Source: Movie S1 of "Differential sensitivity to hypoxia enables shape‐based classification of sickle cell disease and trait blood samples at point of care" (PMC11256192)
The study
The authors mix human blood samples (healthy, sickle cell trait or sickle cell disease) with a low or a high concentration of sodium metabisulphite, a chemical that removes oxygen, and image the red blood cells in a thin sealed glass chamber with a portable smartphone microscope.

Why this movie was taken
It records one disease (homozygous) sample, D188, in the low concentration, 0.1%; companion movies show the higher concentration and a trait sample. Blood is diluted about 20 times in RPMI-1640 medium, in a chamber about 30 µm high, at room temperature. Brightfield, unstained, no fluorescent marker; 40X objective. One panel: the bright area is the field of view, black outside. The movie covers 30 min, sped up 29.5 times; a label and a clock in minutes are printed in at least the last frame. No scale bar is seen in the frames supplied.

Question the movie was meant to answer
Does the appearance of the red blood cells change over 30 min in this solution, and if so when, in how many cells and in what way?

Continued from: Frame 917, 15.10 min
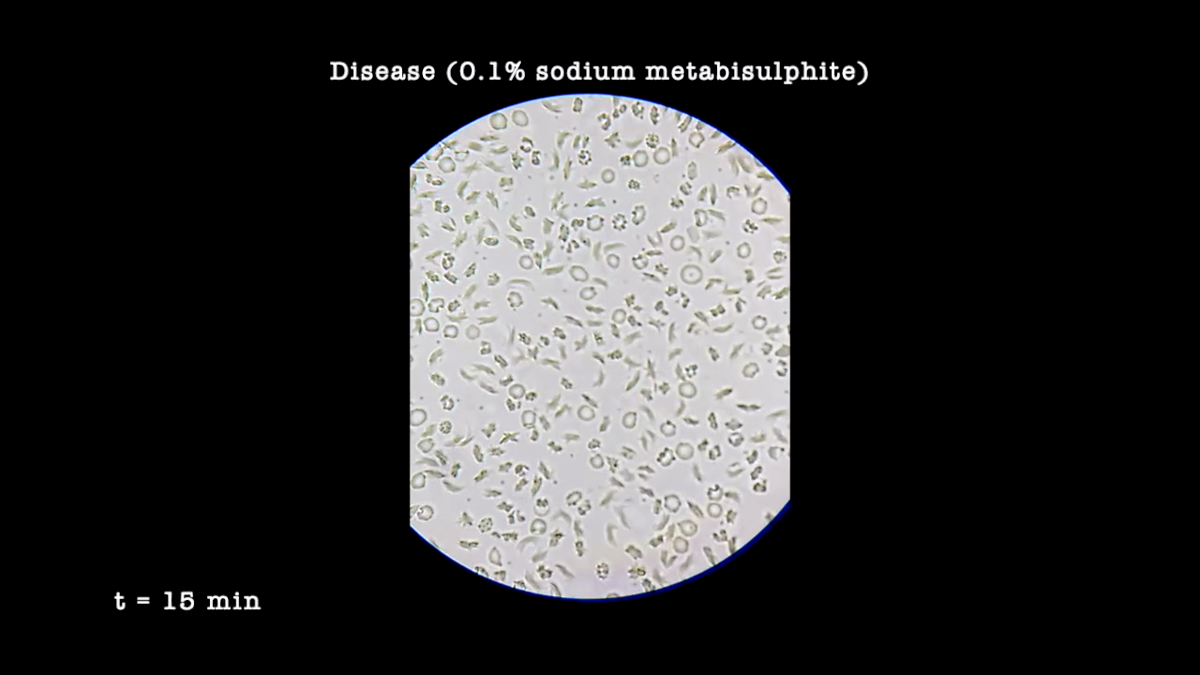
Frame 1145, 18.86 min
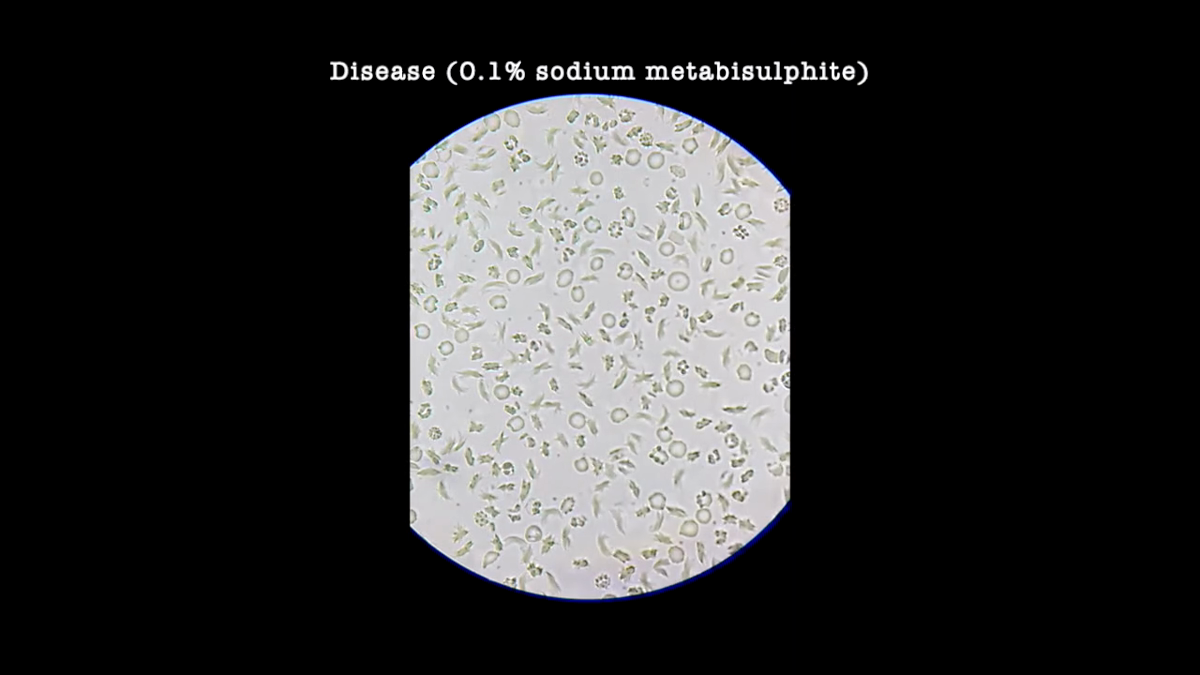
The sickled population has reached a near-plateau. Over almost four minutes I can follow most of the surviving discs through to the end, including the one with the central spot and several neighbouring pairs, and none clearly collapses. Crescents, blades and ragged forms stay distorted, with no convincing return to a disc. That supports persistent HbS polymer under sustained low oxygen, and suggests that the readily sickled cells are mostly spent.

The surviving discs are not all alike. Some stay smoothly round, whereas others keep corners; one large disc near the chamber's visible edge shows a more distinct point while its body stays broad. Local pushing by fibres could explain this, though tilt could too. Dilute HbS, fetal haemoglobin or donor haemoglobin remain possible reasons for resisting collapse, and outline alone cannot separate them.

Many cells drift together while others turn or change spacing, so weak flow still moves loosely settled cells. The heavily studded cells keep their knobs.

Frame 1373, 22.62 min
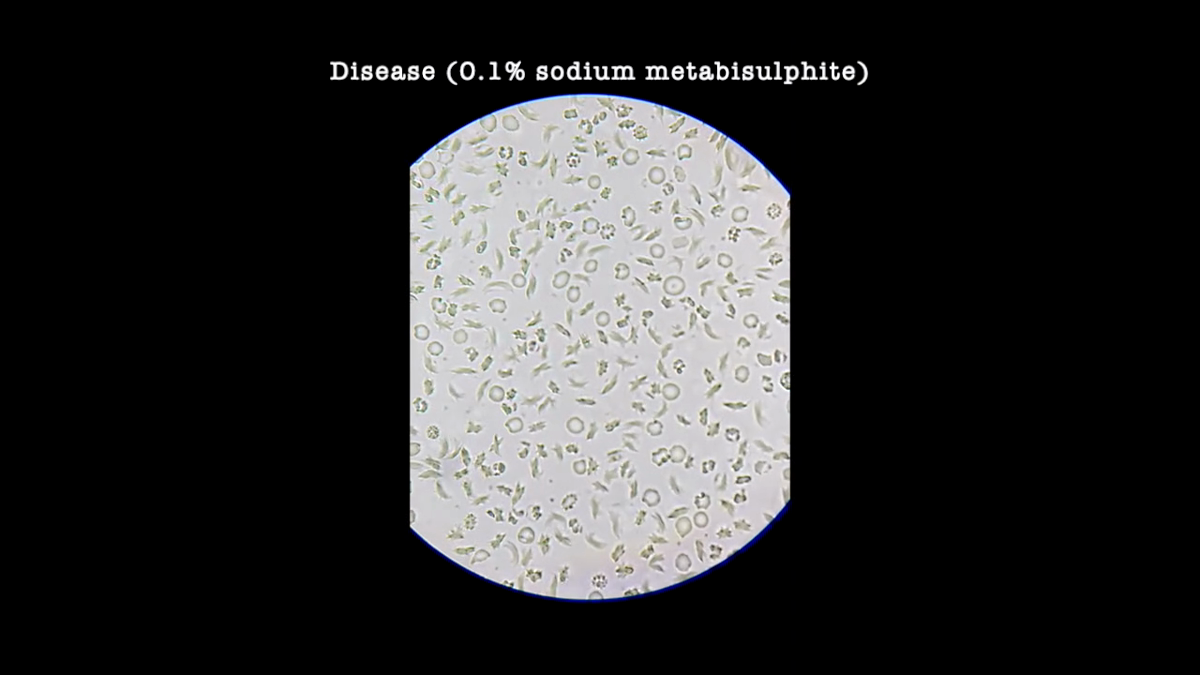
The sickled population stays near its plateau, but conversion has not fully stopped. One disc in the lower half of the field, lying beside a crescent and already slightly cornered at 18.86 min, becomes notched and darker by 19.5 min and a narrow, ragged body by about 20.1 min. It keeps that form to 22.6 min while nearby discs stay round, so a brief tilt or focus change is unlikely. Probably HbS fibres finally distorted a cell with a long delay time. Its earlier corner hints that cornered discs may already hold some polymer, but other cornered discs, including the pointed one near the chamber's visible edge, stay broad.

I find no other clear collapse and no crescent rounding up again, which fits sustained low oxygen. The disc with the central spot and most other survivors persist, so resistance is still a property of individual cells. The heavily studded cells keep their knobs, and loose cells continue to drift and turn.

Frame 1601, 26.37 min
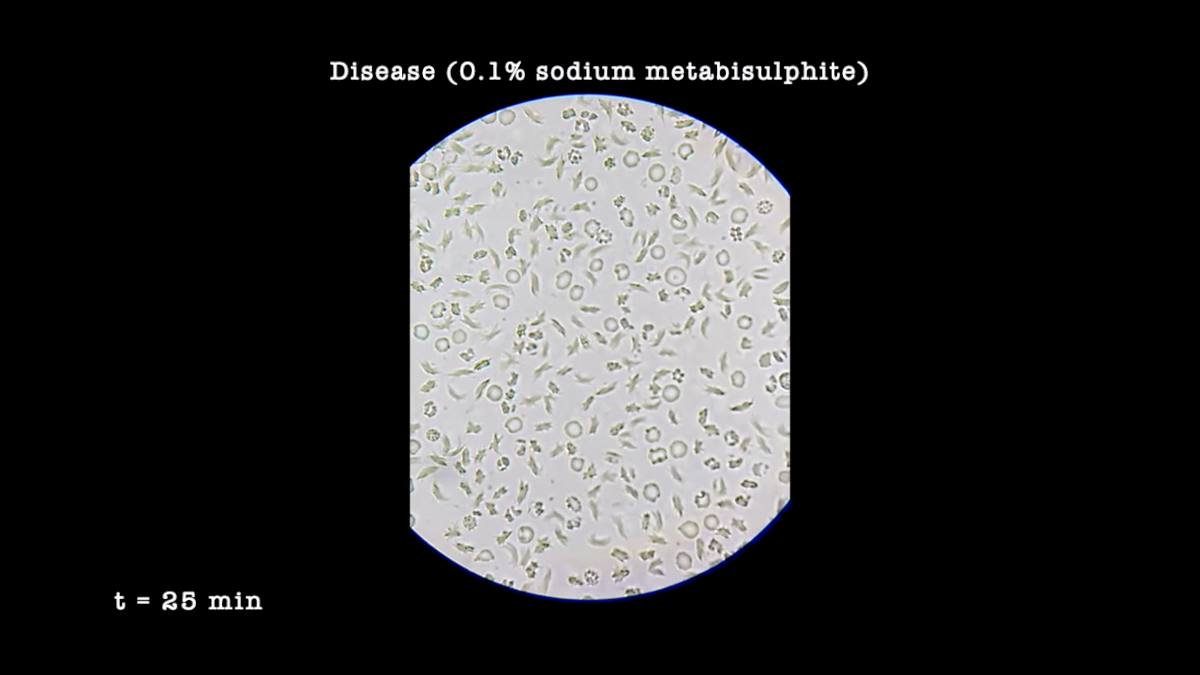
The sickled population holds its plateau: I find no surviving disc that clearly collapses and no crescent or ragged cell that rounds up, although cells near the edge of view are harder to follow. The disc with the central spot and most other survivors persist, and the late convert from about 20 min is not followed by an obvious second one. This fits HbS polymer kept stable by sustained low oxygen, with few susceptible cells left.

The broad, pointed disc near the chamber's visible edge swings its point around by about 25 min, yet the point and rounded body remain. That weakens tilt as the explanation and makes a real, stiff protrusion more likely, perhaps propped by local fibres. By contrast, a lumpy cell beside a large disc becomes four-cornered while that disc stays round, so turning is the likelier cause. Loosely settled cells keep drifting, and heavily studded cells retain their knobs.

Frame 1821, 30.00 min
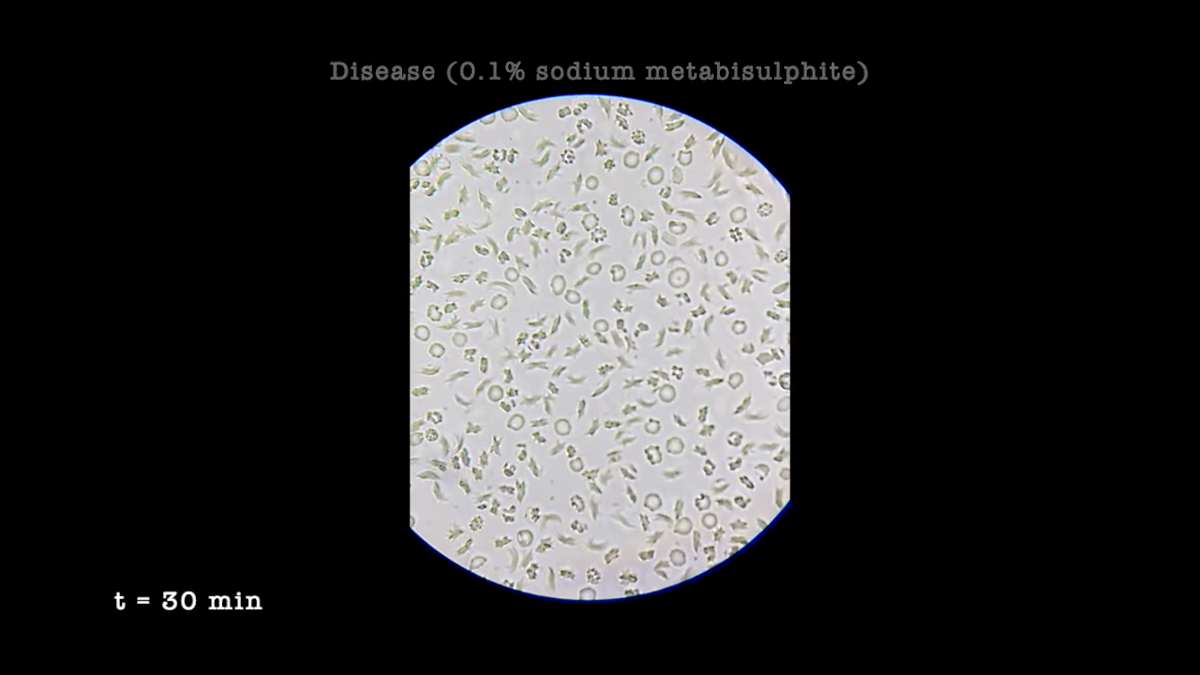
The sickled population holds its plateau to the end of the 30 min. The surviving discs can nearly all be followed across this interval, including the one with the central spot, and none clearly collapses. No crescent or ragged cell convincingly rounds up, so HbS polymer probably persists under low oxygen, though nothing here tests reversal by reoxygenation.

The broad disc near the chamber's visible edge swings its point to another side and still keeps it, further supporting a stiff protrusion. The lumpy cell beside the large disc loses its four-cornered profile and looks narrower, so turning remains the best explanation. Heavily studded cells stay studded.

Overall, 0.1% metabisulphite was followed by a lag of about three and a half minutes from the start of recording, a wave peaking near 7 to 9.5 min, and a mostly sickled population with a resistant minority of a few dozen discs. That spread probably reflects cell-to-cell differences in haemoglobin concentration and type, which this unstained movie cannot measure.

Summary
These red cells carry sickle haemoglobin (HbS), which stays dissolved with oxygen but, from other work, polymerises into stiff fibres when deoxygenated, after a delay steeply dependent on its concentration. At 0 min most cells were smooth discs or ovals, with some pointed, notched or knobbed cells already present. Through 2.84 min they settled and drifted without clear new sickling. The first smooth ovals became dark and jagged at about 3.5 min, each within seconds, and several dozen cells were distorted by 6.6 min. The main wave ran from about 7 to 9.5 min, producing crescents, blades and ragged forms that outnumbered smooth cells by 10 min. Conversions dwindled by 14 min, and one late convert appeared near 20 min. A few dozen discs stayed broad to 30 min, and no cell clearly recovered. Metabisulphite probably lowered oxygen throughout the chamber, while each cell's haemoglobin set its timing. Oxygen and polymer were not measured.

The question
Yes: red-cell appearance changes markedly, and the movie answers when and how clearly but how many only partly. Frames at 0 and 2.77 min show mostly rounded cells; intervening footage places onset near 3.5 min and the main wave at 7 to 9.5 min. By 14.11 min most cells are crescents, pointed blades or ragged forms, and 18.86 and 30.00 min show the plateau. Roughly a few dozen discs resist. An exact percentage is uncertain because cells drift, tilt and leave view, and some were misshapen at the start. In the companion movie of a trait sample at the same dose, cells grow knobbier but show no such wave, so this dose and chamber alone do not make every red cell collapse. In the disease sample at 0.3%, most cells are distorted by about 5 min, which fits dose-dependent deoxygenation. No movie shows the disease sample untreated, so cause is strongly suggested, not proved.

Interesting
First, round discs survive beside crescents (14.11 to 30.00 min). They include small and very large discs, so size is a poor guide. Their haemoglobin may be dilute or rich in fetal haemoglobin, or some may be transfused donor cells. In the 0.3% movie of the same sample far fewer round discs remain, so most of the resistance probably depends on dose, and donor cells are a less likely general explanation. I am confident they persist, but not why. Staining the tracked cells for fetal haemoglobin and donor blood-group antigens, and measuring their haemoglobin concentration, would help separate these.

Second, many early converts were small and jagged, whereas many later ones were smooth crescents. The 0.3% sample, which sickled sooner, ends with more compact, ragged cells and fewer long ones. Other work links rapid oxygen loss to granular shapes and gradual loss to crescents (PMC5367819). Dense cells may nucleate many fibre domains, and slower converters fewer, aligned ones. I am moderately sure of the trend. Tracking cell size and shape under polarised light, with controlled oxygen ramps, would test it.

Third, one broad disc kept its point while turning, and a slightly cornered disc collapsed near 20 min. Outwardly intact cells may already contain polymer. I am fairly sure the point is real, but unsure of its cause. Birefringence or single-cell stiffness measurements, followed by reoxygenation, could show whether fibres prop it.

